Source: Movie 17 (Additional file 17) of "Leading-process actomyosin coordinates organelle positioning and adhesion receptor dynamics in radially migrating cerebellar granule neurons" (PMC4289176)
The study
The authors film cerebellar granule neurons from postnatal day 7 mice, cultured with a few glia so that they migrate along glial fibres, and test what myosin II and actin filaments do in organelle positioning and cell adhesion during migration.

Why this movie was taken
It belongs to the acute drug experiments on migrating neurons. H2B-mCherry (red) labels the nucleus, used to follow the cell body; Arl13b-Venus (green) labels the primary cilium. Jasplakinolide (5 µM), which hyperstabilises actin filaments, is added to the bath during filming. The figure legend gives about 18 min before addition and 28 min after; the general methods give 24 and 36 min, and the exact addition frame is not marked. The methods warn that addition can briefly defocus or shift cells. Single panel, spinning-disk confocal; several labelled cells are in view. Clock in hours:minutes:seconds, from 00:00:44 to 00:46:44, about 2 min per frame. Scale bar 10 µm.

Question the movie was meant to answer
How do the primary cilium and the nucleus move before and after jasplakinolide is added?

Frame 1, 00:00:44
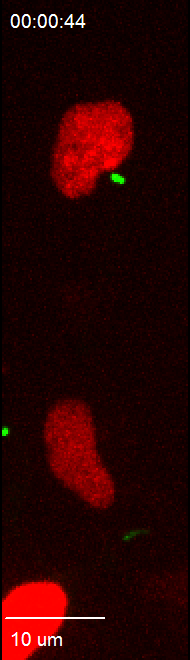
Cerebellar granule neurons migrate along glial fibres by extending a leading process and pulling the nucleus after it in steps. The primary cilium grows from the mother centriole, so Arl13b-Venus also gives the approximate position of the centrosome, while H2B-mCherry marks the chromatin and so tracks the cell body. In earlier work on these neurons, the centrosome usually advances into the proximal leading process before the nucleus follows, with myosin II pulling on a continually remodelled actin network. Jasplakinolide stabilises the filaments and impairs that remodelling, so the experiment asks whether moving these organelles needs actin turnover as well as actin itself.

This is the untreated baseline. The middle neuron's nucleus is stretched to about 11 µm and narrows away from the upper cell. A faint, slender cilium lies 3–4 µm beyond its tip, but about equally close to a dimmer neighbouring nucleus, so the middle cell's centrosome cannot be placed. The upper neuron holds its short cilium close against an indentation in a broader nucleus: the cilium lies about 3 µm from the nuclear centre on the side facing the middle cell, while one nuclear lobe reaches about 2 µm farther. Arl13b-Venus also labels membranes very faintly, revealing a thin process from beside this cilium to the middle cell, though not whose it is. A bright nucleus and a separate cilium, in a rounded cell body of its own, lie partly out of view. One frame cannot show whether any of these cells is moving, or in which direction.

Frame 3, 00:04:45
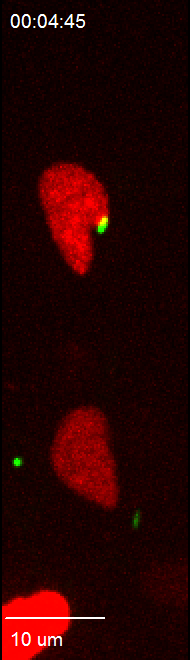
The upper neuron is in a fast forward step, well before either stated time of drug addition. Its nucleus advances about 6–8 µm in 4 min toward the middle cell, which stays nearly in place, so this is not field drift. The front of the nucleus moves farther than its rear and narrows into a point, as if the nucleus is being drawn or squeezed into a narrow space; these markers cannot separate pulling in front from actomyosin contraction behind.

The cilium travels the same way but only about 5 µm, reorienting as it goes. The nuclear tip therefore extends from about 2 to 5 µm beyond it, leaving the cilium beside the nucleus. The centrosome, inferred from it, is losing ground in this step: it falls farther behind the nuclear front and from about 3 to 1.5 µm ahead of the nuclear centre.

The middle nucleus reshapes from bent to teardrop with little net advance. The slender cilium beyond it turns and comes about 1 µm closer, but may belong to the dimmer neighbour. The two nuclei are thus out of phase at baseline, consistent with stepwise migration.

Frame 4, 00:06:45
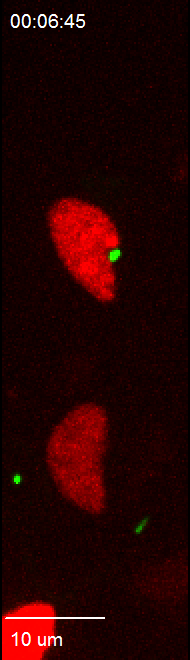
The upper neuron continues its fast step, and its rear is now catching up. In 2 min the back of the nucleus advances about 3.4 µm, while the tip goes about 2.7 µm forward and swings sideways toward the cilium's side. The nucleus stays about 11 µm long, so it is translocating and turning rather than stretching further.

The cilium advances about 3 µm and stays in a nuclear notch, with the tip still nearly 5 µm ahead. The centrosome, inferred from it, is therefore no longer losing ground to the nuclear front: the two organelles travel together, perhaps coupled through the cytoskeleton or carried by the same actomyosin flow.

The middle nucleus barely advances, but its side facing the slender cilium becomes concave and its tip swings away, widening their gap from about 3 to 4 µm. As that cilium may belong to the dimmer neighbouring cell, the gap says little about coupling within the middle cell. The separate cilium moves about 1.7 µm in the upper neuron's direction, and faint membrane Venus places it in a rounded cell of its own, distinct from the partly visible bright nucleus, which moves the same way. All this is still pre-drug motility.

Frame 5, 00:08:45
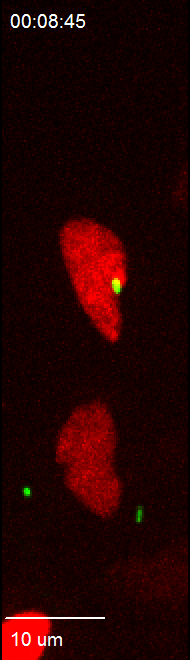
The upper neuron keeps stepping, but its nucleus stretches again. Over 2 min the tip advances about 4 µm and the rear about 2 µm, so the nucleus lengthens from about 11 to 13 µm and tapers. The front and rear thus alternate in leading, suggesting that the forces on them are not steady or not applied evenly. The cilium advances about 3 µm, turns closer to the migration axis and now overlaps the nucleus, probably in a fold or just above or below it. The tip is nearly 6 µm beyond it and the nuclear centre only about 1 µm behind it. The inferred centrosome thus moves with the nucleus without leading its front, so a simple pull toward the centrosome does not explain the front's advance.

The middle nucleus becomes bilobed, pinched at mid-length, and shifts about 1 µm toward the slender cilium. That cilium turns and backs up about 1 µm, as does the dimmer nucleus beside it, narrowing its gap to the middle nucleus from 4 to about 2 µm; its owner remains uncertain. Local squeezing, perhaps by cortical actomyosin, could reshape the middle nucleus. By the stated timings, the drug is still absent.

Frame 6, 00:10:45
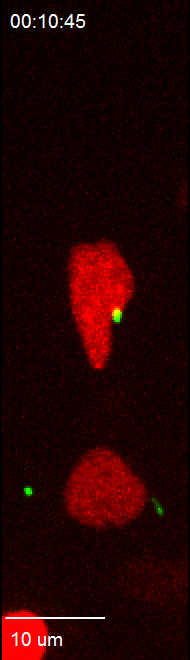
The middle neuron now takes a step of its own, led by the rear. In 2 min the back of its nucleus advances about 4.6 µm and the front only about 1 µm, so the nucleus shortens from about 11.5 to 8 µm, widens and loses its pinch, while its centre moves about 3 µm forward. Last interval's bilobed shape may thus have been a nucleus partway through a step. Rear actomyosin contraction or relaxation of a stretched nucleus could each bring the back forward. The slender cilium shifts about 2 µm sideways and turns, ending about 1 µm from the nuclear flank. It could equally belong to the dimmer neighbouring cell, so the middle cell's centrosome still cannot be placed.

The upper neuron translocates almost as a unit: nuclear rear, tip and cilium each advance 2–3 µm, while the tip swings away from the cilium, which sits at the shoulder where the nucleus narrows. The separate cilium and partly visible nucleus barely move, ruling out drift. By the stated timings, this is still untreated motility.

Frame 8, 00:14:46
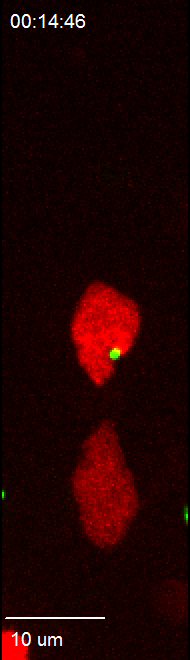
The upper neuron ends its stretched phase as nuclear rear and cilium catch up with the front. Over 4 min the rear advances about 4 µm and the tip about 2 µm, shortening the nucleus from about 13 to 10.5 µm. The tip pauses at first while the cilium advances about 2 µm; then nucleus and cilium move on together. The tip's lead over the cilium falls from about 5.5 to 3 µm, so the inferred centrosome regains ground. Rear contraction or elastic recoil could shorten the nucleus, but its onward movement needs continuing force.

The middle nucleus lengthens from about 8 to 13 µm, first forward, then backward into a point facing the upper neuron, with almost no net displacement. Its rounding was therefore reversible, but its centre keeps the roughly 3 µm gained in the previous step. The slender cilium moves away, to nearly 5 µm from the nuclear flank; late in the interval the dimmer nucleus shifts sideways with it by 2–3 µm while the middle nucleus does not, so the cilium more probably belongs to that neighbour. The cilia on either side separate in opposite directions, arguing against simple drift. By the stated timings, this remains pre-drug.

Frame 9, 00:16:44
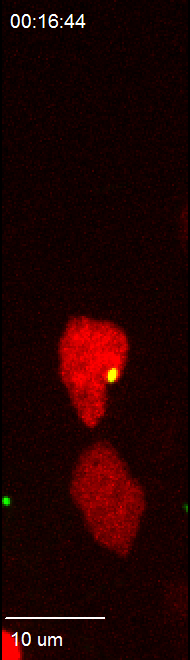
The upper neuron drives its nucleus forward again, and the nucleus outruns the centrosome inferred from the cilium. In about 2 min the tip advances about 4.3 µm, the rear about 3.6 µm and the cilium only about 2 µm. The tip's lead over the cilium therefore grows from about 3 to 5.5 µm, undoing the recent catch-up. The nucleus has a broad rear and a narrow front, with the cilium at the shoulder between them and now overlapping chromatin. This shape would fit a nucleus squeezed past a lagging centrosome, perhaps by actomyosin contraction behind it, though pulling on the nucleus from in front is not excluded.

The middle nucleus loses its backward point: its near end withdraws about 2 µm while its far end extends about 1 µm and swings sideways. The gap between the nuclei still shrinks from about 3.5 to 1 µm, so the cell bodies may be touching, and pushing could contribute. The flanking cilia move less than 1 µm, in opposite directions, arguing against drift. By either stated timing, the drug is still absent.

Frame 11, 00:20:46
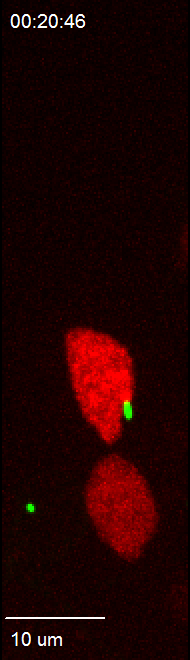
The upper neuron's nucleus slows sharply while its cilium, and by inference its centrosome, keeps advancing. Around 00:18:45 both nuclei and the separate cilium shift together by 1–2 µm, so relative positions are the safer guide. Allowing for that shift, the upper nucleus nearly pauses, then its tip creeps forward about 1 µm, with the rear moving less. The cilium gains roughly 3 µm over the 4 min and emerges from its overlap with chromatin, cutting the tip's lead from about 5.5 to 3.5 µm. Nucleus and centrosome can therefore move separately. The nearby middle cell may also be obstructing the nucleus.

The middle nucleus is briefly notched, then rounds into a smooth oval about 1 µm shorter, with little net movement of its own.

The common shift fits the legend's addition at about 18 min, but does not prove it; the methods' 24 min would leave this untreated. A similar cilium catch-up occurred at baseline, so this slowing cannot yet be attributed to jasplakinolide.

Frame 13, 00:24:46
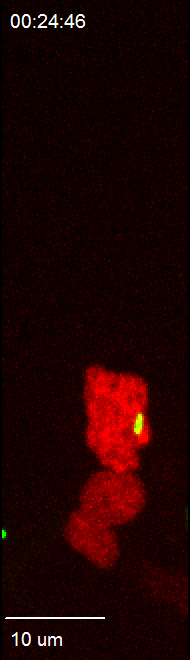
The upper neuron's nucleus advances again while its cilium, and by inference its centrosome, falls behind. Over 4 min the rear moves about 3.7 µm and the tip 2.8 µm, but the cilium only about 1.3 µm, so the tip's lead returns from about 3.4 to 5 µm and the cilium again overlaps chromatin. Most of the rear's gain comes late, as the nucleus shortens and becomes blocky with a broader front, probably squeezed from behind while the middle cell resists ahead.

The middle nucleus deforms strongly: a deep notch opens in one flank, then a waist separates two lobes, the nearer pressed against the upper nucleus. Local cortical contraction, compression by the neighbour, or both could cause this.

All tracked structures shift the same way by at least 1 µm in the last 2 min, so some late displacement may be movement of the field. This would also fit drug addition near 24 min. If addition was at 18 min instead, jasplakinolide has not yet stopped nuclear movement, and the earlier slowing was temporary.

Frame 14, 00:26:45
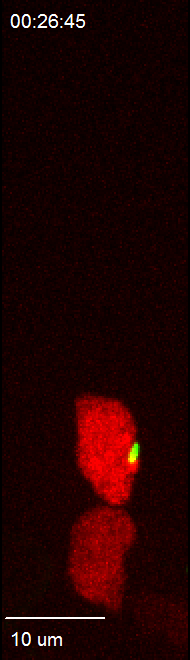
The neurons probably moved little on their own here: nearly all of the displacement is shared. The upper nucleus, its cilium, the middle nucleus and the faint neighbouring nucleus all move about 3–4 µm the same way, while the separate cilium leaves view. Cells migrating out of phase would not do this, so the field or culture probably shifted. This is larger than the shift near 18:45 and favours drug addition around 24 min, without proving it.

Relative to the neighbouring nucleus, the upper nucleus and cilium hardly advance. The tip's lead over the cilium changes only from about 5 to 5.5 µm, so the centrosome inferred from it stays beside the nucleus.

Nuclear shape still changes: the upper nucleus loses its blocky front and tapers smoothly, while the middle one's waist opens into a bean shape with one concave flank. Local squeezing has probably eased or been redistributed, so the nuclei remain deformable. One interval cannot separate early jasplakinolide action from a normal pause.

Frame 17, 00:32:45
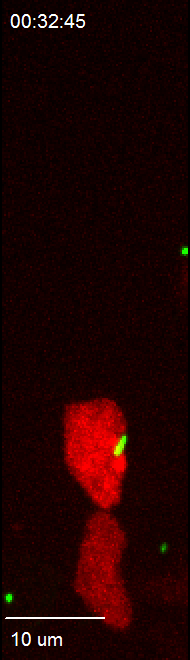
The upper neuron has nearly stopped migrating, its longest pause so far and the first with jasplakinolide present by either stated timing. Its nuclear front and rear each advance about 0.5 µm or less in 6 min, against 2–4 µm per 2 min in baseline steps. The inferred centrosome does not catch up as it did in earlier pauses: the cilium slips back slightly, widening the tip's lead from about 5.2 to 6.3 µm, and stays in its notch behind a small chromatin bulge. It was ahead of the nuclear centre throughout migration and is now level with it. Stabilised actin could stall both organelles by blocking filament turnover, but obstruction by the middle cell or an ordinary pause remains possible.

The cell is not frozen. Behind the stalled nucleus, the faint Venus-labelled membrane of a trailing process gathers into a bulge about 3 µm across, so the rear is probably still retracting, though a change of focus may help it show. The middle nucleus narrows and lengthens from about 10.5 to 12 µm as its far end extends about 2 µm away from the upper cell. The faint cilium returns near the dimmer nucleus beside it. Two others appear at opposite edges at the end, one beside a faint nucleus, too late to assign motion.

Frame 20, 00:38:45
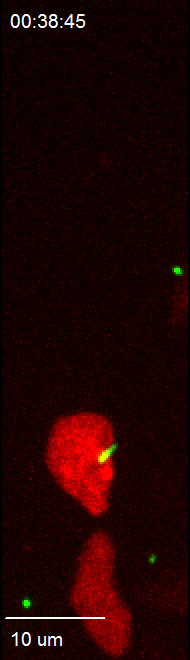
The upper neuron stays stalled, now about 12 minutes without a forward step, and its cilium, by inference its centrosome, is stalled too. The nuclear tip and cilium each move only about 0.8 µm along the migration axis in 6 min, much of it probably a shared shift, because a faint cilium nearby moves similarly. The tip's lead stays near 6.3 µm, with no catch-up. The gap to the middle nucleus opens from almost nothing to about 1.5 µm, yet the nucleus does not advance into it. That gap is not empty: faint membrane Venus fills it and grows stronger, so the cell bodies are probably still in contact and obstruction cannot be dismissed. Loss of propulsion when actin filaments cannot turn over would explain the stall as well.

The stall is not paralysis. The upper nucleus shortens slightly and rounds at the rear, perhaps relaxing, while its cilium pivots until its far end projects past the nuclear edge. The middle nucleus creeps forward 2–2.5 µm as a unit, its bend deepening, and other cilia still shift differently. Residual force or incomplete drug action probably remains.

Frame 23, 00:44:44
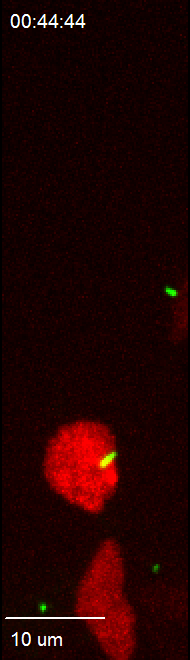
The upper neuron remains stalled, about 18 min after its last forward step, and its nucleus is now losing the tapered shape it had while migrating. The nucleus shortens from about 10.5 to 9.3 µm and widens slightly as its rear comes forward and its tip blunts and retreats up to 0.4 µm, mostly in the last 4 min. Its rear and cilium drift forward only about 0.7 µm, much like a faint cilium beside the middle cell, so little of this is migration. The tip's lead over the cilium falls from about 6.4 to 5.4 µm because the tip fails to share that drift, not because the inferred centrosome catches up as at baseline. The cilium keeps its notch and angle. The nucleus is probably relaxing as forward pulling or squeezing weakens, consistent with hyperstabilised actin.

The distance to the middle nucleus widens to about 2.6 µm, but faint membrane Venus still bridges it, so contact with the cell ahead persists and could still hinder advance. The middle nucleus tilts and straightens slightly, and the cilium and partly visible nucleus behind advance together about 2 µm, perhaps one cell still migrating slowly. The arrest is therefore not equally complete everywhere.

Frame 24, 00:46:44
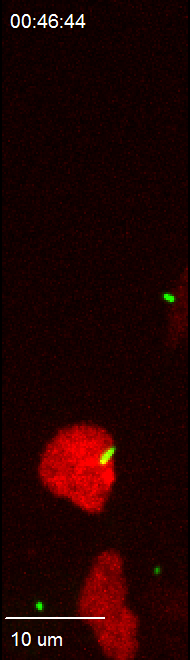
The upper neuron ends the movie still stalled, about 20 min after its last forward step. Its nuclear tip does not advance, and its cilium, and by inference its centrosome, slips back about 0.4 µm, lengthening the tip's lead from about 5.4 to 5.8 µm. The cilium stays in its notch, pivoting slightly, and now lies about 1 µm behind the nuclear centre. The nucleus bulges by a fraction of a micrometre on the opposite flank, in keeping with relaxation.

The middle nucleus remains deformable: its near end blunts and withdraws about 1 µm while its waist sharpens, opening the distance between nuclei to about 3.7 µm, still bridged by faint membrane. The cilium behind creeps forward about 0.6 µm.

At baseline the nuclear tip stayed ahead of the cilium while its lead rose and fell; late in the movie, both organelles lose sustained advance in this cell. An untreated neuron in the same study (Movie 11) also rested its nucleus for about 25 min, but its cilium advanced about 14 µm meanwhile, so the joint stall is the more telling sign. This supports a need for actin turnover, not just filaments, perhaps because stabilised filaments cannot be remodelled as myosin II pulls. One clearly followed cell, a neighbour in its path, an unmarked addition time and no vehicle control here leave this suggestive.

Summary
Granule neurons migrate by moving the nucleus and centrosome in steps, using actomyosin forces; here the cilium marks the centrosome indirectly. From 00:00:44 to 00:20:46 the upper neuron's nucleus and cilium each travelled about 23–25 µm, including a shared shift of about 1 µm. The nuclear tip was already 2 µm ahead of the cilium at the start and stayed ahead, with the lead then varying between about 3 and 6 µm. The cilium remained ahead of the nuclear centre, by about 3 µm at 00:00:44, 00:12:46 and 00:20:46 and only about 1 µm in between, so centrosome and nucleus gained ground in turn. The middle nucleus reshaped repeatedly and advanced about 5 µm.

Around 00:18:45 and 00:26:45 the whole field shifted, either of which could mark drug addition. Allowing for shared movement, the upper nucleus already slowed after 00:16:44, to perhaps a third of its earlier 1.4 µm/min, as it met the middle cell. From about 00:26:45 it stalled together with its cilium. Between 00:32:45 and 00:46:44 its tip advanced about 0.5 µm, while the nucleus shortened from about 11 to 9 µm and rounded, and the cilium slipped to about 1 µm behind the nuclear centre. Other cells kept deforming or creeping. Jasplakinolide probably stalls migration by preventing the filament remodelling that myosin II needs to move these organelles.

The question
Before addition, the upper neuron's nucleus and cilium both advance in irregular steps, sometimes together and sometimes in turn, with the nuclear tip ahead of the cilium (00:00:44–00:16:44). After addition by either timing, both lose sustained advance (00:26:45–00:46:44): the nucleus relaxes nearly in place and the cilium pivots, drifting only about 1 µm after 00:32:45.

The movie answers the question partly. It describes the motion well in one cell, but cause is less certain: the addition frame is unmarked, field shifts complicate 00:18:45–00:26:45, the middle cell may obstruct the path throughout, and there is no vehicle control here. Two other movies of the study help. In untreated Movie 11 a nucleus rested for about 25 min, moving less than 2 µm, while its cilium advanced about 14 µm, so a nuclear pause alone would not show a drug effect. In Movie 7, also with jasplakinolide, a nucleus slowed from about 0.9 to 0.15 µm/min and its Golgi nearly stopped too.

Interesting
1. The nuclear tip leads the cilium in every frame, although the cilium is ahead of the nuclear centre during migration. Granule-cell centrosomes are known to move dynamically around the nucleus (PMC7080992), and in these cells myosin II gathers in the proximal leading process (PMC7490296). Pulling on the nucleus independent of the centrosome, or contraction behind, could drive the tip. The order is clear in this one cell; the mechanism is not. Test: film a centrosome marker with myosin II and ablate actomyosin behind or ahead of the nucleus.

2. The upper nucleus rounds during the stall (00:32:45–00:46:44), as if stretching force were lost. Confidence is moderate, since nuclei of these cells often rotate (PMC7080992). Test: three-dimensional imaging with a nuclear tension sensor, comparing jasplakinolide, blebbistatin and vehicle.

3. Arrest is uneven: the cilium behind the upper cell moves about 4.8 µm between 00:32:45 and 00:46:44, the middle nucleus still bends, and faint membrane gathers behind the stalled upper nucleus from 00:26:45 to 00:32:45, as if its trailing process still retracted. Drug sensitivity may depend on migration phase, or microtubule motors may supply residual force. The difference in movement is fairly sure, its cause a guess. Test: many cells with membrane and actin labels, sorted by phase at addition, with and without dynein inhibition.

